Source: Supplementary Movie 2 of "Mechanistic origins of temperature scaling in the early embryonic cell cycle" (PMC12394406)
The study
The authors measure how temperature affects the timing of the early embryonic cell cycle in several cold-blooded species, and combine this with frog egg extracts and mathematical models of the cell cycle oscillator.

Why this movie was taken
It is one of the time-lapse recordings of Xenopus laevis embryos from which the authors scored early developmental events by eye. Eggs were fertilized and then imaged in a temperature-controlled chamber, here at 11 °C; a companion movie shows the same species at 21 °C. No genetic change, drug or fluorescent marker is mentioned for these embryos; they are seen from the outside, in colour, in a single panel. The embryos are opaque, so only the surface can be followed. The printed clock gives time in hpf (hours post-fertilization), shown as hours:minutes, from 00:00 to 09:57. The 200 frames over this span work out at about 3 min apart; playback is 10 frames per second. No scale bar is visible in the frames supplied.

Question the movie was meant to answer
At this temperature, what changes can be seen at the surface of the embryos after fertilization, and when does each one happen?

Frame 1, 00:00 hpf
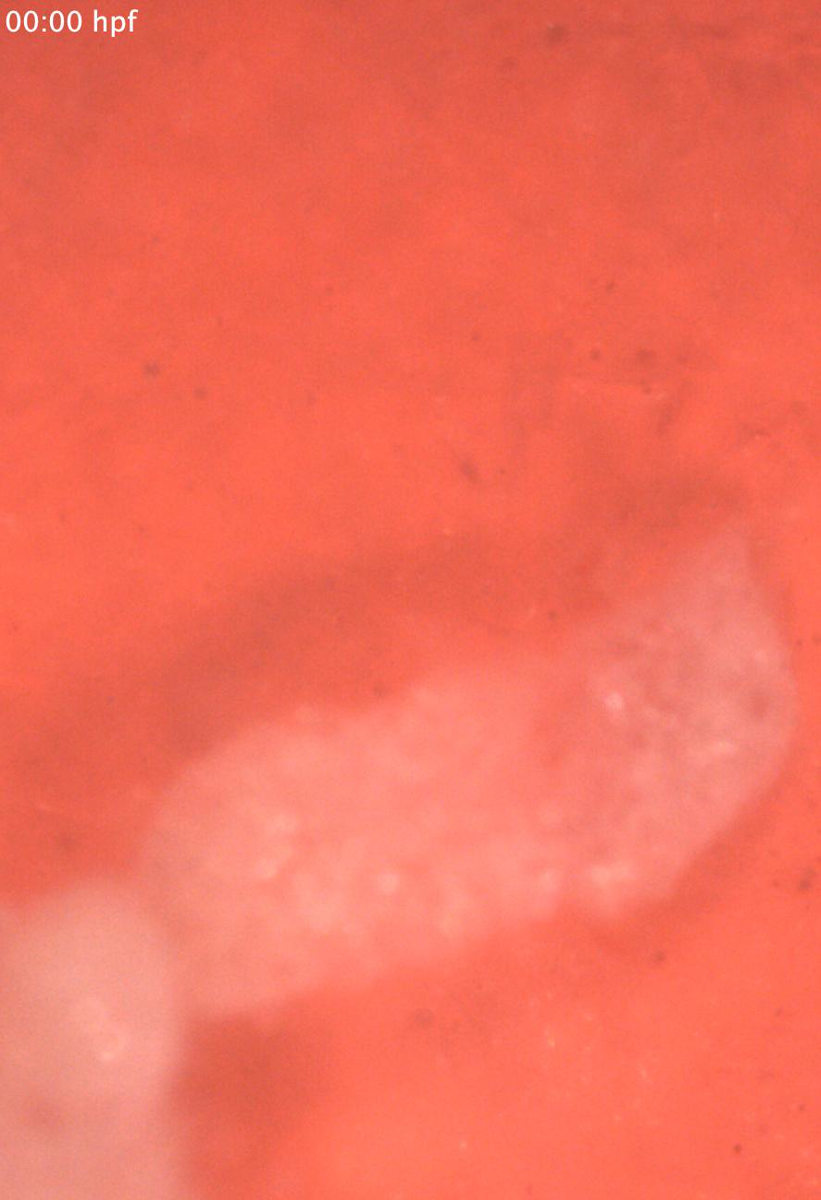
The Xenopus laevis zygote is a single, very large cell, known from other work to be about 1.2 mm across, with a pigmented animal half, a pale yolky vegetal half and coats of vitelline envelope and jelly. Sperm entry triggers a calcium wave that destroys cyclin B, releases the egg from metaphase II arrest and drives cortical granule exocytosis. The animal cortex then contracts, and the egg rotates within its lifted envelope so that pigment faces up. A Cdk1–cyclin B/APC oscillator subsequently drives a long first cycle and faster, nearly synchronous cleavages, running largely on maternal stores without growth. Cold slows these enzymes, perhaps unequally. The experiment asks how much later each surface event comes at 11 °C; at 21–23 °C first cleavage usually falls near 1.5 h.

At 00:00 the clock marks fertilization, but I cannot identify an embryo here: there is no round cell with a pigmented cap, and the close-up shows only background. The pale, granular, elongated mass and its blurred neighbour have no egg-like polarity. They are possibly pieces of testis, commonly used as the sperm source, though this is a guess. So the frame sets time zero without yet showing egg activation, cortical contraction or cleavage.

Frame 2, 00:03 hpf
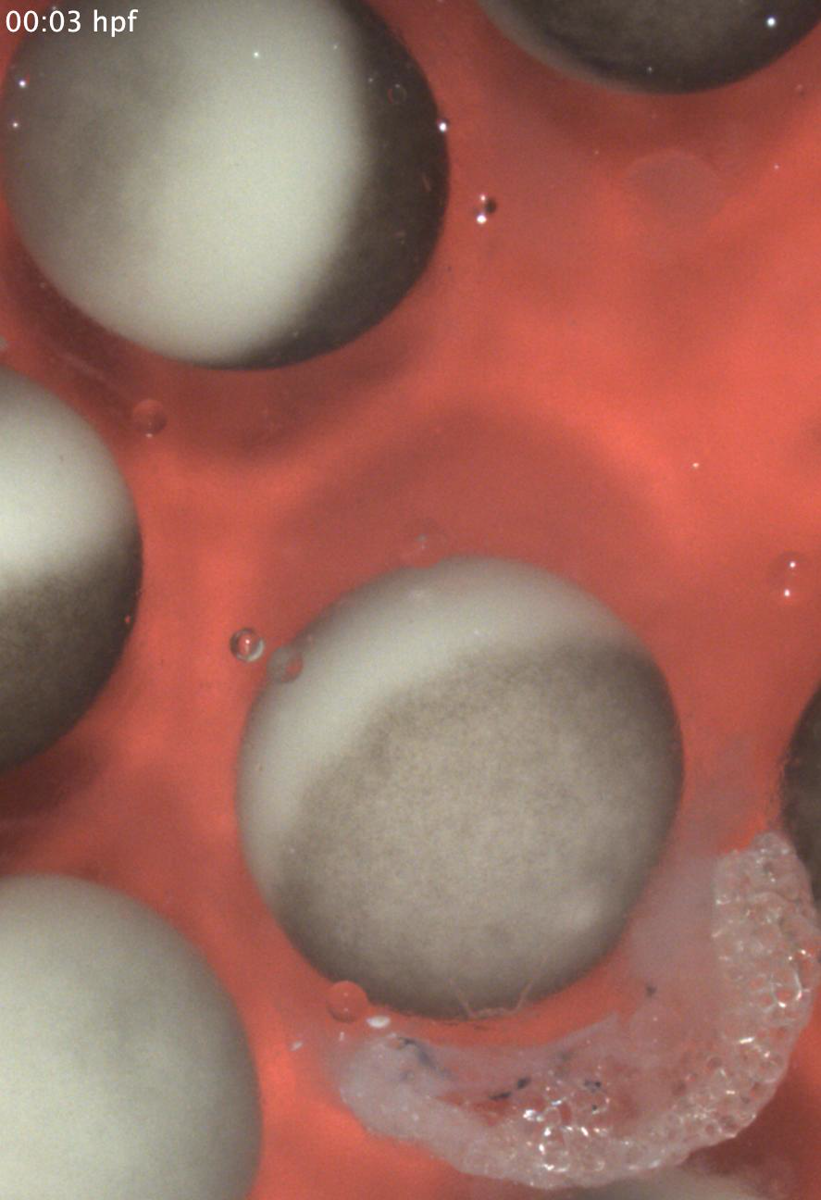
The eggs have not yet turned with gravity, which suggests that their vitelline envelopes still hold them in the positions in which they landed. Their pigmented animal halves point in different directions: one egg shows mostly pale vegetal surface, while its neighbour shows a broad animal cap. In Xenopus, fertilization triggers cortical granule release, which lifts the envelope. The dense, yolky vegetal half can then sink, usually within 10–20 min at room temperature. Here that release may be starting or still to come; cold would probably slow it, and sperm entry itself cannot be seen.

All the egg surfaces are smooth, with no furrow, as expected so long before first cleavage. The field differs entirely from that at 00:00, so the eggs' appearance is a change of view and no cortical contraction can be measured between the two. The pale tissue beside the central egg, packed with rounded, tubule-like profiles, strengthens the earlier guess of testis.

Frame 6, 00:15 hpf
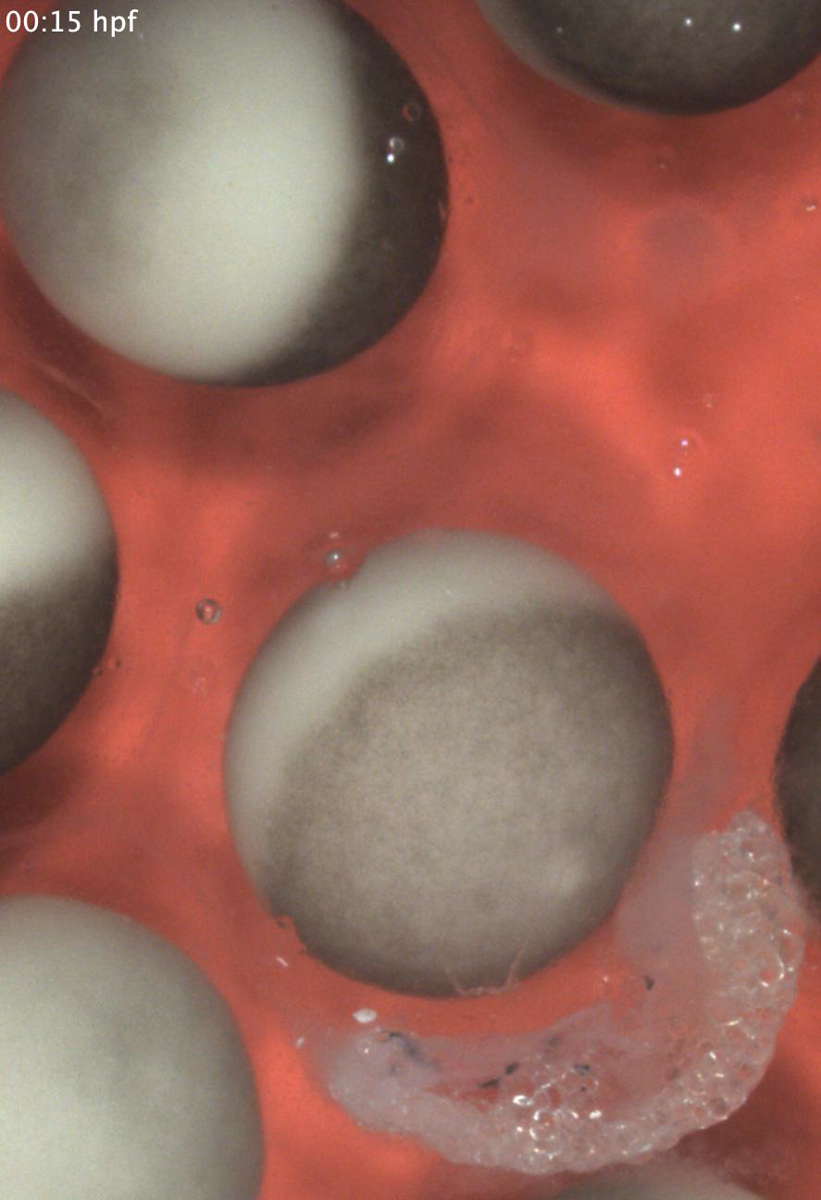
The eggs are still locked in their landing orientations at 15 min, so none has visibly completed the turn that would show its vitelline envelope had lifted free. On the central egg the border between pigmented animal and pale vegetal surface keeps its angle and extent, and its upper-left neighbour still presents mostly vegetal surface. The animal pigment has not visibly drawn toward the pole either, so I see no cortical contraction.

At room temperature, both responses are usually under way by this age. The delay fits cold-slowed calcium release, exocytosis and actomyosin contraction, but an unfertilized egg would look the same so far.

The eggs shift slightly in different directions without rolling, probably because their jelly coats are swelling with water or settling. A small pale patch within the central egg's pigment moves with it; it may be the maturation spot over the meiotic spindle, though a reflection is possible.

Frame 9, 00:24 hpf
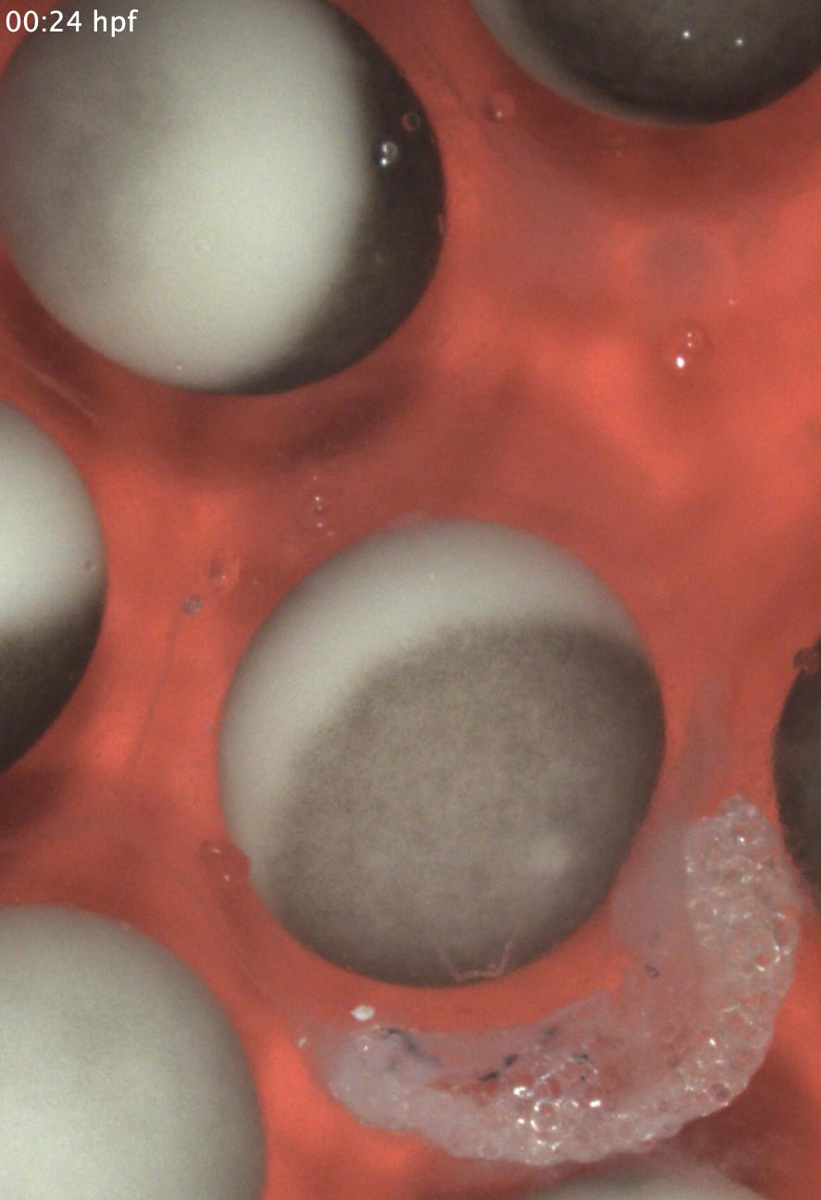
The central egg is now probably undergoing animal cortical contraction, the first visible sign here that it has been activated. The edge of its animal pigment draws back toward the animal pole, widening the pale vegetal crescent and sharpening the border, mostly between 21 and 24 min. The pale patch in the pigment shifts slightly toward that edge while the edge moves toward it. A simple roll would carry both the same way, so the cortex is more likely shortening. That relative shift also makes a surface mark, perhaps the maturation spot, likelier than a reflection.

Known work in Xenopus links this contraction to the activating calcium rise and actomyosin; neither is seen here, and activation alone does not prove that a sperm entered.

The pigment edge of the egg to its left may also retreat slightly. The eggs keep their tilted, differing orientations, so gravity-driven rotation is still not evident, and no furrow has formed.

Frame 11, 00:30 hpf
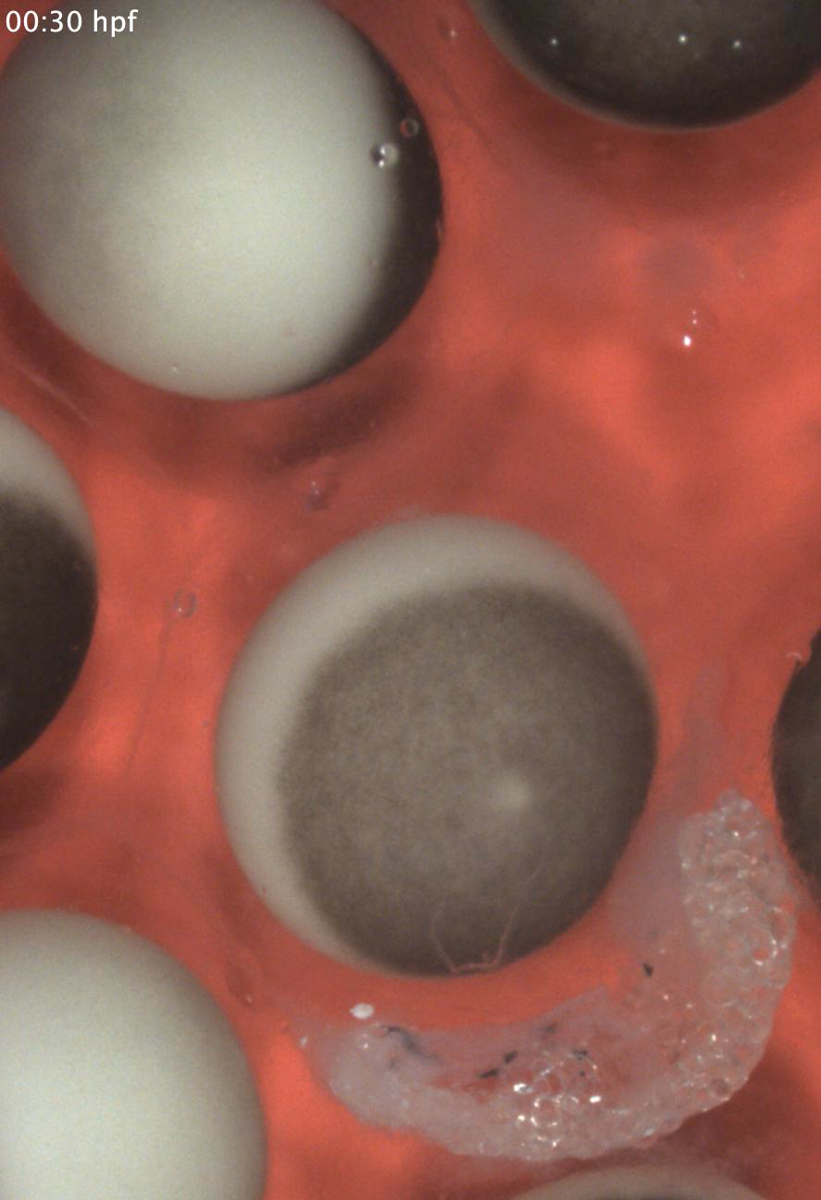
The eggs are now turning with gravity, so their vitelline envelopes have probably lifted enough for the dense yolk to sink. In the central egg, the pale patch travels toward the middle of the visible face and the leading pigment edge advances with it, while vegetal surface appears behind. A fibre outside the cell barely moves, suggesting that the egg slides inside its coats. In the egg at the left margin, animal pigment sweeps over the vegetal face, faster after 00:27. The upper-right egg's pale rim also shrinks.

The upper-left egg instead loses pigment at its margin, toward its hidden side. Animal contraction is the likelier cause there, although a roll could contribute. The lower-left egg remains vegetal-side up.

Known work attributes this freedom to cortical granule exocytosis, which fills the perivitelline space, so rotation strengthens the case for activation but does not prove sperm entry. It begins somewhat later than is usual at room temperature, consistent with cold slowing. No furrow is present.

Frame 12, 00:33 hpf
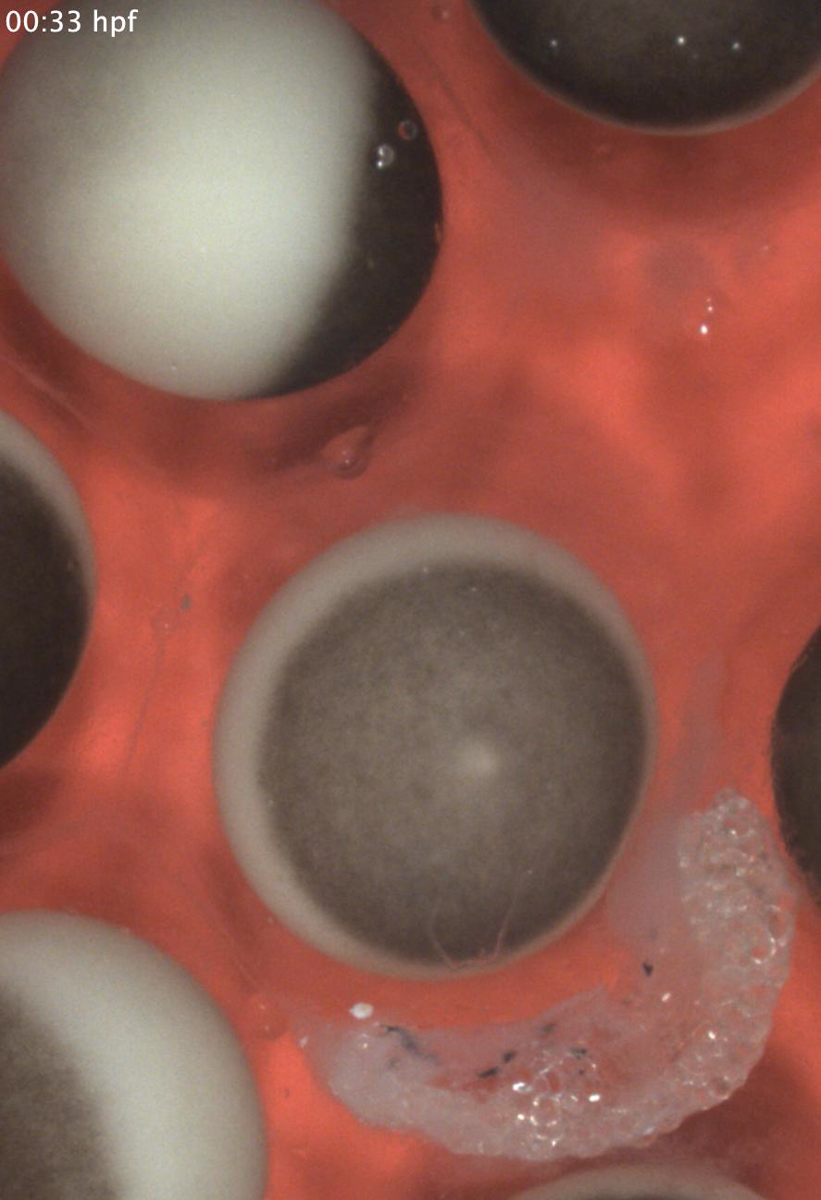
The turn with gravity is now reaching the most inverted eggs, so their envelopes too have probably lifted enough to free them. Animal pigment sweeps far onto the face of the lower-left egg, which was vegetal-side up three minutes ago. The upper-left egg reverses its earlier loss: its pigment advances from the margin, while small bubbles over it stay put, so the egg is sliding beneath its coats.

The central egg is nearly upright. Its pale patch moves close to the middle of the pigmented cap and the vegetal rim becomes more even all round, placing the patch near the animal pole, as expected of a maturation spot.

Inverted eggs may start late because dense yolk sitting almost directly on top exerts little turning force until the egg tips; slower envelope lifting could also explain it. This is whole-egg turning, distinct from the later cortical rotation that sets the dorsal side. No furrow is visible.

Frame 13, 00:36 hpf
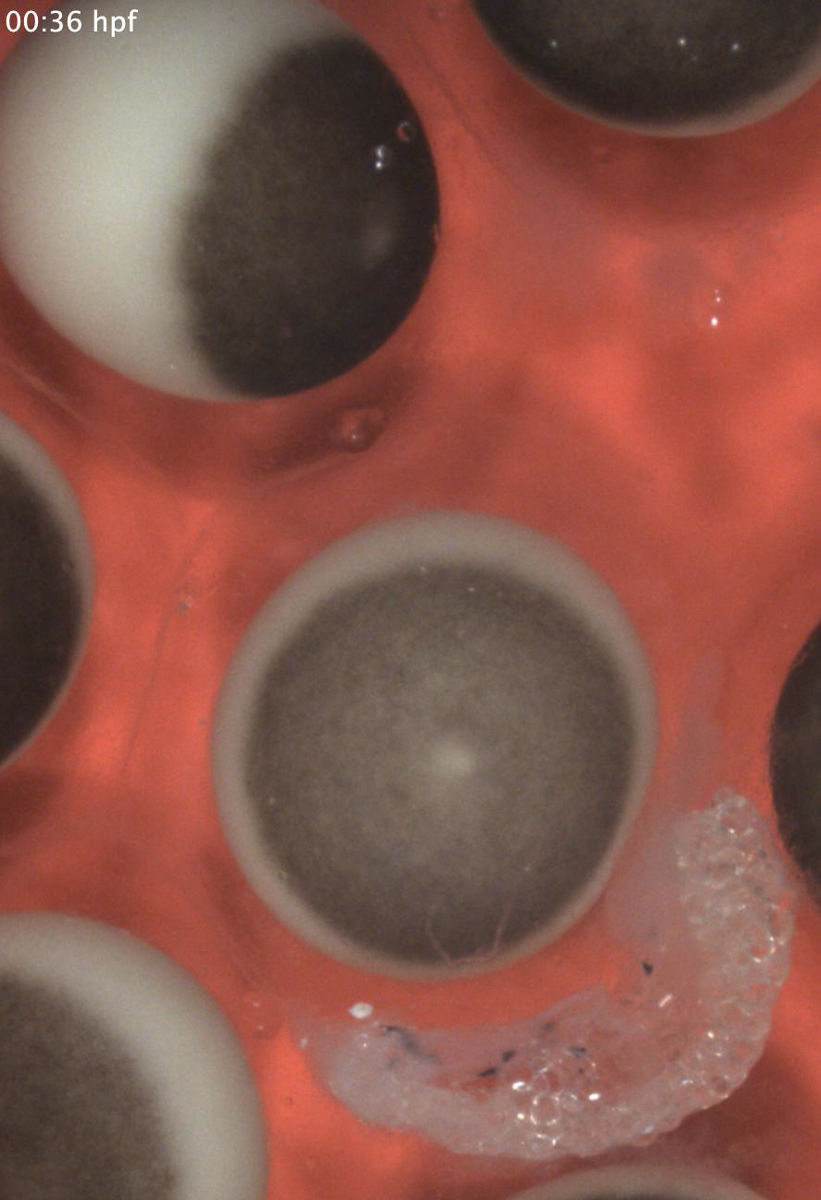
Gravity is now righting the upper-left egg quickly. Its pigment border crosses the middle of the visible face, a turn of very roughly 45° in three minutes, while the bubbles above it barely move. The faint pigment on its opposite margin disappears at the same time, so the whole cell is rolling rather than spreading its pigment. A pale patch comes into view near its leading side, resembling the central egg's, which strengthens the case for a maturation spot marking the animal pole.

This burst supports the earlier idea that an inverted egg starts slowly: the turning force on its dense yolk should be greatest when the animal–vegetal axis lies nearly sideways. The lower-left egg also continues to right itself, but less dramatically. The central egg makes only a small final adjustment, its patch moving closer to the middle and its vegetal rim evening out.

The eggs thus differ mainly in how far they have turned. None shows a furrow.

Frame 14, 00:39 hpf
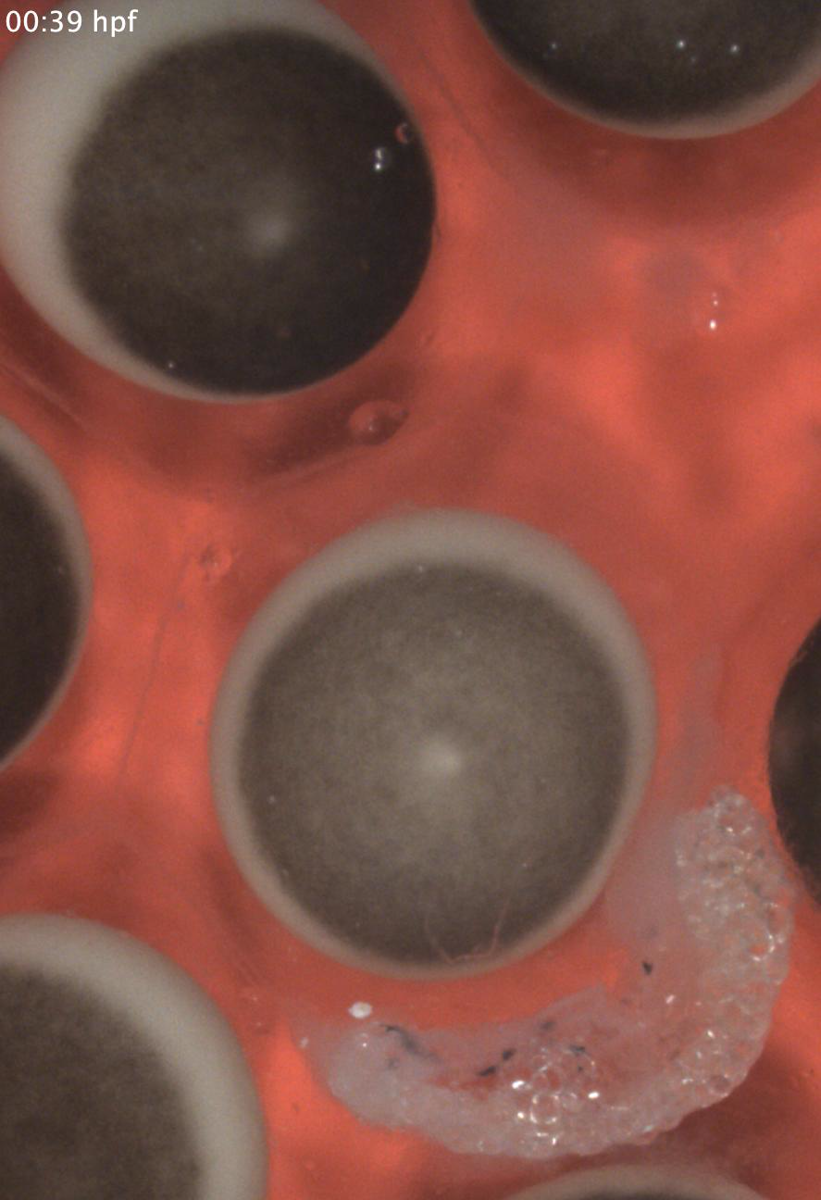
The upper-left egg is nearing upright, and its turn is slowing as the dense yolk settles beneath the animal half. Its maturation-spot-like patch and its advancing pigment border both travel about 35° around the cell, by my rough estimate, compared with roughly 45° in the previous interval. This fits a turning force that weakens as the egg's axis approaches vertical.

Because the patch and border move together, the egg is rolling as a unit, with no clear contraction or spreading of the animal cortex. A speck that lay over vegetal surface stays put as pigment slides beneath it, as do the bubbles, so the cell is still turning freely inside its envelope. The patch moves with the egg and nears the middle of the cap, further favouring a maturation spot over a reflection.

The lower-left egg still gains a little visible pigment, while the central egg makes only a slight adjustment. Neither shows a furrow, so the visible change is still righting, not division.

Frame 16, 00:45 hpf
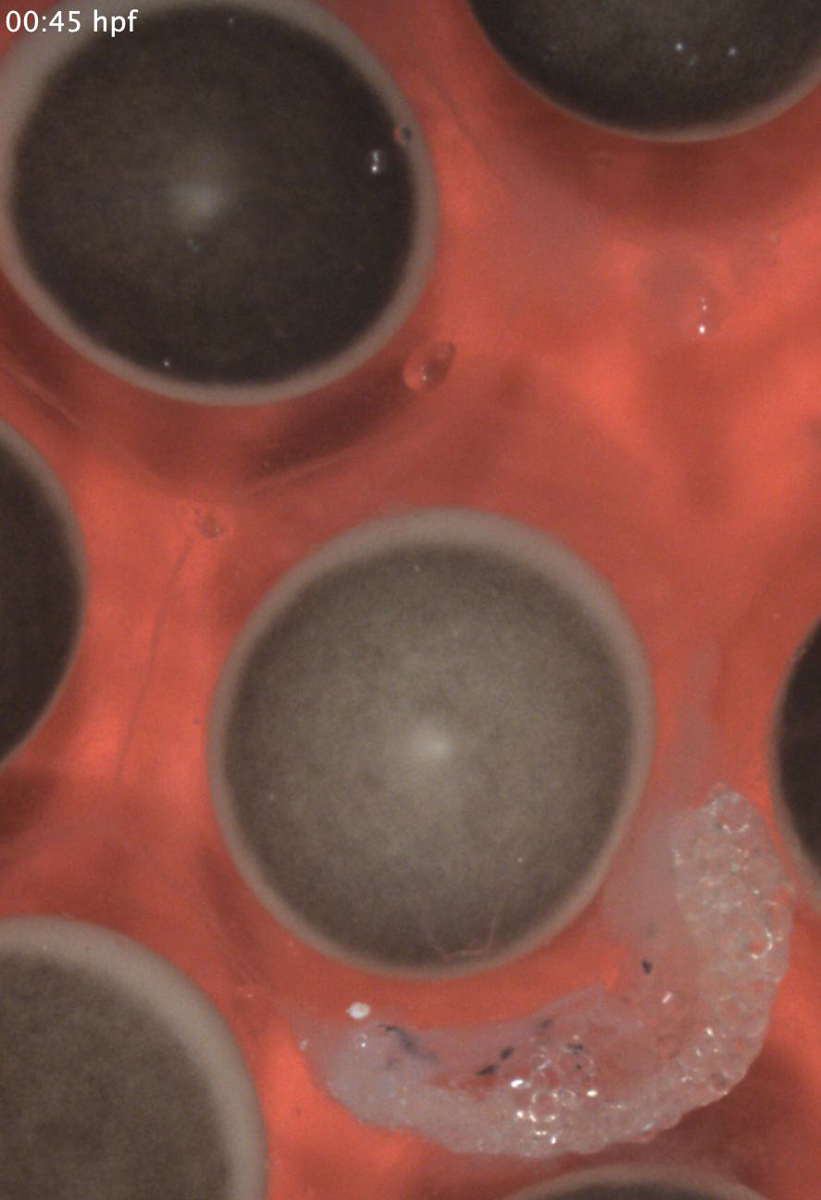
The upper-left egg is finishing its gravity-driven turn, and its dense yolk has probably come to rest beneath the animal half. Its maturation-spot-like patch travels roughly 14° in the first three minutes and 8° in the next, by my rough estimate, ending near the middle of the pigmented cap. A vegetal rim emerges on the side where none was visible, while the bubbles and a speck beside the patch barely move, so the cell is still sliding inside its coats. This continued slowing fits a turning force that fades as the egg's axis approaches vertical.

In the central egg, pigment gains slightly on several sides, with no matching loss opposite. A roll alone would not do this; the animal cortex is probably beginning to relax after its earlier contraction, as known in activated Xenopus eggs, though the change is small. The lower-left egg's pigment also advances, but its hidden far side leaves rolling possible. No furrow is visible.

